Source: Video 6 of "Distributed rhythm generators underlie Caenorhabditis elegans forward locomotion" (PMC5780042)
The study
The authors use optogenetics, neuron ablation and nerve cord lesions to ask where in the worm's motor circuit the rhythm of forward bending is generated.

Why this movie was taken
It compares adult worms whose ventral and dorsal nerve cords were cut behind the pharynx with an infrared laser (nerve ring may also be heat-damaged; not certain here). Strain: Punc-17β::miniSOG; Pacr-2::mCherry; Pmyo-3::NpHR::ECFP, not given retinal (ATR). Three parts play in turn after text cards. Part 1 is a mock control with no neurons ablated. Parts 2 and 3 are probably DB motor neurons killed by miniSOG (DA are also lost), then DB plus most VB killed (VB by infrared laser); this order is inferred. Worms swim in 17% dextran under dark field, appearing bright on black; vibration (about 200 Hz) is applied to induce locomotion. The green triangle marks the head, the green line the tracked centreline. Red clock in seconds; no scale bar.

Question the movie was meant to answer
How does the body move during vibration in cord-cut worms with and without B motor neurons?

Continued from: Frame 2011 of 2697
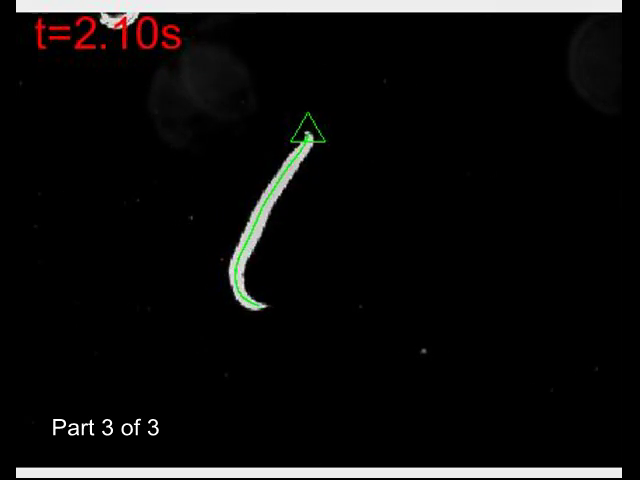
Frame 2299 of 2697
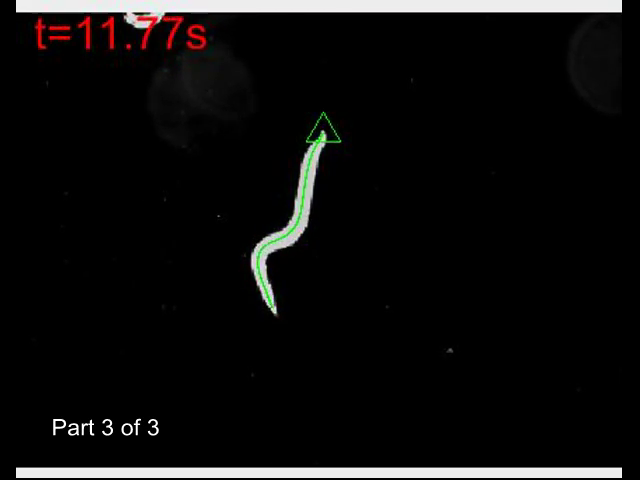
Trunk muscle now holds two opposite contractions almost in place, so drive or tone survives on both sides without becoming rhythm. The rear hook tightens until about 2.8 s; then the tail tip straightens, by about 5 s, leaving a sharp bend about 70% of the way back that hardly changes in depth until 11.77 s. A shallow counterbend forms just ahead of it near midbody, stays steady from 5.27 to 8.43 s, then nearly doubles within about half a second after 9.3 s and stays deeper.

A counterbend lasting this long is unlikely to come from fluid drag alone. Surviving VB or VA cells could excite ventral muscle and AS cells dorsal muscle, though uneven muscle tone is also possible.

Neither bend changes sides or travels tailward, and the worm makes no headway past nearby particles. Followed about six times a second, the trunk shows no control-like wave; the front third only flexes weakly and briefly, near 7.9 and 9.4 s. The nose changes sides at about 8.4 s while the trunk barely moves, so the head does not visibly pace the rear. The step in the counterbend comes with the second of these small flexes, which hints that anterior movement can still nudge midbody muscle. Whether vibration continued here is unmarked, so low arousal may contribute.

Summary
In *C. elegans*, B motor neurons excite body-wall muscle and, through GABAergic D neurons, relax the opposite side; B cells also respond to bending ahead of them (known from other work). With the cords cut behind the pharynx, the control worm's trunk still undulated. It was almost still until about 0.7 s, coiled by 1.5 s, opened and reclosed that coil about every 0.6 s, and alternated sides from about 3.5 s. Bends then travelled tailward in cycles of mostly 0.7–1.3 s (about 1 s on average, longer once near 7–8.5 s), favouring one side until about 13 s and becoming balanced by about 18 s, and the worm advanced past nearby particles.

The DB-ablated worm snapped into a coil between 0.9 and 1.70 s, held it without reopening until about 20.6 s, then opened slowly to a hook by 24.87 s without changing sides. The worm lacking DB and most VB showed one slow rear contraction from about 1.4 s, then held opposite midbody and rear bends. From about 12 s the midbody bend deepened slowly as the rear bend faded, folding the worm into a hairpin by about 20 s, with head and tail nearly touching at the end (24.93 s). It never alternated or made headway.

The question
The movie answers this for one worm per condition. Vibrated, cord-cut worms with B neurons undulate and swim forward: the control's alternation and tailward wave show this (frame 256 onward). Without DB the trunk coils quickly but stays bent to one side (frames 1081–1795), and without DB and most VB it moves slowly, holds nearly fixed bends and finally folds (frames 1981–2696). Followed about six times a second, neither ablated worm shows repeated alternation or a travelling wave.

This fits the card's claim that removing B neurons eliminates undulation. Vibration timing is unmarked, but the first two worms burst into movement at about 0.8–1.0 s, so it probably began then and the DB-ablated worm responded to it. DA loss, heat damage or fading arousal could still contribute.

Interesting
1. The DB-ablated trunk closes its coil in under a second, keeps it for about 19 s, then unwinds front to rear. The control makes a similar coil but reopens it within about half a second. Unopposed tonic VB drive could hold it, with DD neurons relaxing dorsal muscle. Sure of the coil; unsure of the cause. Test: identify the ventral side, image muscle calcium, and silence VB cells during a coil.

2. The worm lacking most B neurons forms a tight rear hook, holds opposite bends while the nose changes sides, and then folds at midbody over about ten seconds. Surviving VB, VA or AS cells, or muscle tone, could maintain the bends; AS cells are known to excite dorsal muscle and VD neurons [PMC6173582]. Sure the bends persist; unsure of the source. Test: count surviving neurons, image their calcium, and ablate AS and VA cells separately.

3. The control's bends become balanced only after more than ten seconds, while head and trunk keep one rhythm. Arousal might shift gradually, and proprioception might couple the regions across the cut. Fairly sure of the pattern, unsure of the mechanism. Test: log vibration onset in many worms, then immobilise the head or neck and measure trunk rhythm.

